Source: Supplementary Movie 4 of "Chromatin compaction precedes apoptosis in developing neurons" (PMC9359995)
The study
The authors film the nuclei of primary cortical neurons from newborn mice, kept in culture, and ask how chromatin is organised before and during different kinds of cell death, using live confocal imaging, drugs and super-resolution microscopy.

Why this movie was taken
It is one of the example cells for treatment with staurosporine (1.5 µM), a protein kinase inhibitor used to induce apoptosis. It shows one neuronal nucleus at day 8 in culture. The neuron expresses H2B::mCherry, a fluorescent histone that marks chromatin, shown here in grey (brighter means more signal); no other channel is shown. Spinning disk confocal; the methods describe 7 planes 2 µm apart, projected into one image. One frame every 10 min; the printed clock runs from -30 to 380 min, with a 30 min untreated baseline before the drug. Scale bar probably 10 µm (stated for Supplementary Movie 1).

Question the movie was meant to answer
Does the nucleus or the chromatin inside it change after staurosporine, and if so how and when?

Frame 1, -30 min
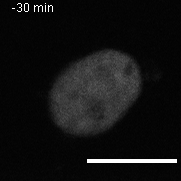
This postmitotic cortical neuron keeps its genome in a smooth, oval interphase nucleus, roughly 11 by 8 µm if the bar is 10 µm. H2B is a core histone of the nucleosome, so H2B::mCherry reports where chromatin is and how densely it is packed, but not whether genes are active.

Before the drug, the chromatin is mostly decondensed: the histone signal fills the nucleus almost evenly up to an unbroken edge, with no condensed clumps, rim or fragments. A few histone-poor regions, the largest off-centre, are probably nucleoli, where ribosomal RNA and protein exclude most chromatin. The slightly brighter patches may be heterochromatin; mouse neurons typically cluster pericentromeric repeats into chromocentres, but here they barely stand out, perhaps because the projection blends chromatin from different depths.

Staurosporine will inhibit many kinases, removing survival signalling. In other cells this leads to mitochondrial cytochrome c release and caspase activation; caspases then cleave lamins and free the nuclease CAD, and the nucleus shrinks, condenses and often fragments. The experiment asks whether this neuron's chromatin follows that course, and whether it reorganises before the nucleus collapses. This single baseline frame shows an intact nucleus with no sign of apoptosis; the marker cannot reveal caspase or mitochondrial state.

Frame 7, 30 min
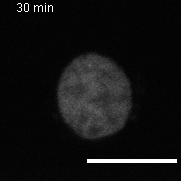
The nucleus is rounding up, turning and losing projected area, and its chromatin has become slightly patchier, but nothing looks apoptotic. Through the untreated frames it stayed elongated, yet it was already turning: the histone-poor pocket near one end swung round by almost 20° between -30 and -20 min, paused, and moved on at a similar pace from -10 min. By 0 min the nucleus was already rounder. It is now about 9.5 by 8 µm, a projected area about 14% smaller, whereas an untreated neuron from the same study keeps its area within about 4%.

Because the turning precedes the drug, staurosporine need not cause it. The rounding fits the drug better: staurosporine inhibits kinases such as ROCK and PKC that maintain actomyosin tension, so the neuron may be losing cytoskeletal forces that stretch its nucleus. Disturbance from adding medium, or tilting of the nucleus, could still contribute; tilting alone could shrink the projection without volume loss.

Several histone-poor regions now stand out between broad denser bands, and the finest mottling is about a fifth stronger than at baseline. This could be early chromatin redistribution, or different regions turned into view and sharper focus. The unbroken edge and absence of bright compact clumps argue against caspase-driven condensation so far.

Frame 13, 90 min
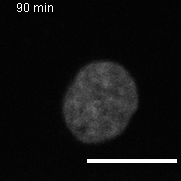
The neuron's chromatin is becoming granular while its nucleus keeps turning and is repeatedly deformed, 90 min into staurosporine. From about 70 min the once smooth histone signal breaks into small denser foci with paler gaps, and by 90 min this fine mottling is about half as strong again as at baseline. An untreated neuron from the same study becomes slightly smoother over the same time, so imaging alone is unlikely to produce it. Chromatin is probably starting to compact locally, still far below pyknotic density; chromocentres turning into view could add to the effect.

One side flattens by 50 min and the outline is angular at 60, flat stretches shift around the edge at 70-80, and the nucleus is again a fairly smooth oval of about 9.5 by 8 µm. Its area is only a few percent less than at 30 min, but about 17% below baseline. In other cells, microtubule motors rotate nuclei while actomyosin restrains and shapes them, and kinase inhibition may upset that balance. However, this nucleus turned before the drug, and another staurosporine-treated neuron stays almost still at this stage, so the motion may be particular to this cell.

The probable nucleoli show as two sharp histone-poor pockets at 50 min, then change position and contrast, as expected if rotation carries them through different depths; this does not show that they dissolve.

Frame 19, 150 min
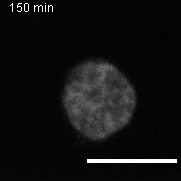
Two and a half hours into staurosporine, the neuron's nucleus is still being turned and bent, while its chromatin grows more granular and its projected area keeps slowly falling. It keeps its oval shape through 110 min, then its long axis swings to a different direction by 120 min as one flank flattens. That flank becomes a shallow notch at 130 min, largely gone by 140 min. Such quick recovery points to passing pressure on an intact, elastic envelope rather than nuclear budding or fragmentation. Neurons of the central nervous system make lamin C but very little lamin A [PMC10501396], which may leave their nuclei easily deformed; the force probably comes from the cytoskeleton or neighbouring organelles, neither of which is labelled.

Small dense foci sharpen between 120 and 150 min, and by 150 min denser strands separate several histone-poor areas. The fine mottling is now about two thirds stronger than before the drug and persists through every change of orientation, so tilt is a poor explanation; gradual local compaction is more likely. The nucleus is now about 8.6 by 7.8 µm, roughly 8% less area than at 90 min and 24% less than at baseline. There are no pyknotic clumps or rim, so this is early compaction rather than collapse.

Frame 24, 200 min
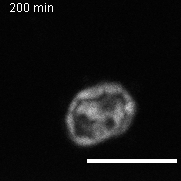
Between 190 and 200 min the neuron's chromatin abruptly condenses, turning a slow decline into nuclear collapse. Until then the nucleus was still being bent, with a deep notch at 170 min that recovered by 180. It had also kept shrinking, to about 35% below its untreated area by 190 min, and its granules had coarsened into short strands. The mottling dipped at 160 and 180 min but stayed well above baseline, and at 190 min it was about twice as strong. Local compaction and loss of nuclear size therefore preceded the switch.

Chromatin then gathers into a dense, almost continuous rim and a bright internal mass, leaving wide histone-poor spaces; at the scale of these masses, contrast doubles in one 10 min interval. The nucleus is about 8.3 by 6.3 µm, some 9% less area than at 190 and 22% less than at 150 min. Tilt cannot explain such contrast; the same histones are probably packed into less space.

In cell-free apoptosis systems, peripheral "ring" condensation is an early step that can precede large-scale DNA fragmentation. Here caspases are the likely trigger, with chromatin still tethered to the envelope, though neither is labelled. The largest space lies near the pocket seen at 180-190 min, so it may be a nucleolus plus newly cleared nucleoplasm.

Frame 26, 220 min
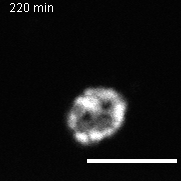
The neuron's chromatin is moving from a continuous ring to separate dense masses, so the collapse is progressing rather than recovering like the earlier dents. At 210 min the rim becomes beaded, with gaps opening on one flank, while the central chromatin thins and the internal mass comes to lie against the rim. By 220 min the beads have thickened into bright blocks, and the nucleus has shrunk to about 7 by 6 µm, roughly a quarter less area than at 200 min. Total H2B need not have risen: denser packing of the same histones can explain the brightening.

In cell-free apoptosis systems, a ring gives way to a "necklace" of this kind when nucleases such as CAD cut the DNA. That is probably happening here, but the marker cannot show DNA cleavage. Shallow notches between blocks suggest a lamina weakened by caspases or pulled inward by contracting chromatin. Histone-poor pockets persist in a faint haze, which may be residual chromatin or blur from the rim above and below. No fragment has separated.

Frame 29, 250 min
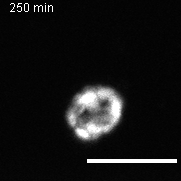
The neuron's collapsing nucleus has slowed sharply but not stopped: after losing about 40% of its projected area between 150 and 220 min, most of it at the end, it loses only about another 10% in the next 30, to roughly 6.5 by 5.5 µm. The chromatin blocks keep nearly the same arrangement, while those beside the upper pocket and at the lower edge become brighter and more compact, so the same histones are probably still packing together locally.

The turning and deep denting have also stopped. Condensed chromatin may have stiffened the nucleus, or the cytoskeletal forces may have failed as caspases cut their substrates or ATP fell; none of these is labelled.

In cell-free apoptosis systems, breaking a necklace into separate bodies needs ATP hydrolysis, so this neuron may be pausing before that step. No fragment has separated, and the upper notch has softened, weakening my suggestion that notches mark where the nucleus will split.

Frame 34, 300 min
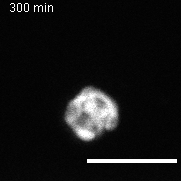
The neuron's nucleus leaves its pause and starts to become lobed, while the condensed ring breaks down. Until 280 min the necklace largely holds, with the two lower blocks merging by 260. Then, between 280 and 290, the strong flank block loses contrast, chromatin signal fills much of the central clearing, and one dense block bulges from the lower end. By 300 a cleft deepens beside it, setting off a rounded bud, yet the nucleus remains just under 6 µm across and no fragment has separated. Total histone signal hardly changes, so this is redistribution rather than loss.

Chromatin has probably come away from the rim as caspases dismantle the lamina and nucleases cut DNA. Rolling of the nucleus could also overlap blocks in the projection, so the dimmer rim does not prove decondensation.

In other apoptotic cells, caspase-activated ROCK1 drives nuclear disintegration [PMC11139034]. Staurosporine can inhibit ROCK, but another neuron given the same dose does break its chromatin into separate bodies (Supplementary Movie 3), so ROCK inhibition alone would not explain why this one holds together. Renewed reshaping weakens my suggestions of lasting stiffening or failed forces, although a weakened envelope could also bulge passively.

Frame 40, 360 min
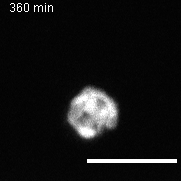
The neuron's nucleus has settled into an almost fixed, condensed state: its chromatin blocks, two main histone-poor pockets and side cleft keep the same arrangement for an hour. It shrinks only slightly, to about 5.5 µm across, perhaps 8% less area, so most compaction was over by 220-250 min.

The bud seen at 300 min neither grows nor detaches, and the cleft does not deepen steadily. The lobing therefore looks like one brief rearrangement rather than the start of progressive fragmentation. Its stability makes lasting force failure or stiffening plausible again, contrary to my last note: the 280-300 min change may have been a passive shift or roll. Low ATP or a cleaved cytoskeleton could explain the arrest, but neither is measured; ROCK inhibition by staurosporine is a weaker explanation, since another neuron on the same dose fragments its chromatin.

Histone signal remains strong and confined, so the chromatin has not visibly dispersed, although the marker cannot show whether its DNA is cut or the plasma membrane is intact.

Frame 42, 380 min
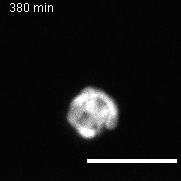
The neuron's nucleus stays arrested in its condensed state to the end of the movie. It remains about 5.5 µm across, and its dense blocks and two main histone-poor pockets keep their places. The lobe beside the cleft looks slightly rounder, but this is barely beyond frame-to-frame variation and nothing detaches. Chromatin that no longer rearranges over 80 min suggests tightly packed material with little active force on it, though ATP and caspase activity remain unmeasured.

Overall, this neuron's nucleus and chromatin change under staurosporine in two phases. Over about three hours the nucleus slowly lost a third of its projected area while chromatin became steadily more granular, with turning and reversible denting superimposed. An abrupt switch at 190-200 min then drew chromatin into a condensed ring, then blocks. Projected area is now about a third of its untreated value; more than half of it was gone by 220 min. The sequence fits early compaction followed by apoptotic ring and necklace condensation, but it stops short of visible separation into fragments. Another neuron on the same dose did fragment, so the drug does not by itself forbid that step; whether this one would have fragmented later cannot be told.

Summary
This neuron first held its genome as decondensed interphase chromatin, with H2B::mCherry filling a smooth oval nucleus around probable nucleoli. The nucleus was turning before the drug, was rounder by 0 min, then was repeatedly flattened and notched until about 190 min but kept recovering, so its envelope was compliant and intact. Under this motion ran two slow trends: projected area fell about 14% by 30 min, 24% by 150 and 35% by 190, and the chromatin became increasingly granular, its fine mottling about half as strong again by 90 min and twice as strong by 190.

Between 190 and 200 min chromatin abruptly packed into a dense rim and an internal mass. By 220 min the rim had become separate blocks, and projected area was under half the untreated value. Compaction then slowed. At 280-300 min the blocks rearranged and a cleft appeared, and from 300 to 380 min the nucleus stayed almost fixed, about 5.5 µm across.

In other apoptotic cells, caspases cut lamins and release the nuclease CAD, which drives the final stages of chromatin condensation [PMC4223357]. That is the likely mechanism of the late steps here, but neither was labelled; what drives the early granulation is unknown.

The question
Yes: both the nucleus and its chromatin change. Chromatin granulates progressively, clearly from about 70-90 min, while the nucleus slowly shrinks; it then collapses into a ring at 190-200 min, shrinking fastest until 220 min. It ends compact and lobed, without visible separation into fragments.

The movie answers whether, how and when clearly for this cell: compare -30 with 90, 150, 190, 200, 220, 300 and 380 min. It answers only partly whether staurosporine caused each change. The study's control neuron keeps its area within about 4% and becomes slightly smoother, and a second staurosporine neuron also turns granular before collapse, there with little prior shrinkage. Both support early compaction as part of the response. The turning began before the drug and is weak in both those cells, so it may be peculiar to this neuron. Rounding had begun by 0 min, tilt may add to the early area loss, and a few cells cannot show typical timing. Caspase dependence is untested.

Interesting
1. Granulation and slow shrinkage preceded the ring by about two hours. Chromatin may begin compacting before the execution phase, or ion and water loss may concentrate it. The trend is clear; its cause and reversibility are not. Image a caspase reporter and nuclear volume together, with and without a caspase inhibitor, and wash the drug out at 90 min.

2. Condensation into a ring switched on within one 10 min interval, yet histone-poor pockets remained. This suggests threshold-like caspase activation, and perhaps nucleolar remnants that resist chromatin invasion. I am confident of the abruptness, less so of the pockets' identity. Image every minute with a caspase reporter and fibrillarin or nucleophosmin, with and without a caspase inhibitor or CAD.

3. The cleft never completed a split, and the blocks held still for 80 min, whereas another neuron on the same dose broke its chromatin into separate bodies. ROCK inhibition by staurosporine therefore cannot be the whole reason; ATP loss, incomplete caspase activity or lasting chromatin cross-association could differ between cells. Film longer, measure ATP and caspase activity in each cell, and test H2B mobility by photobleaching.

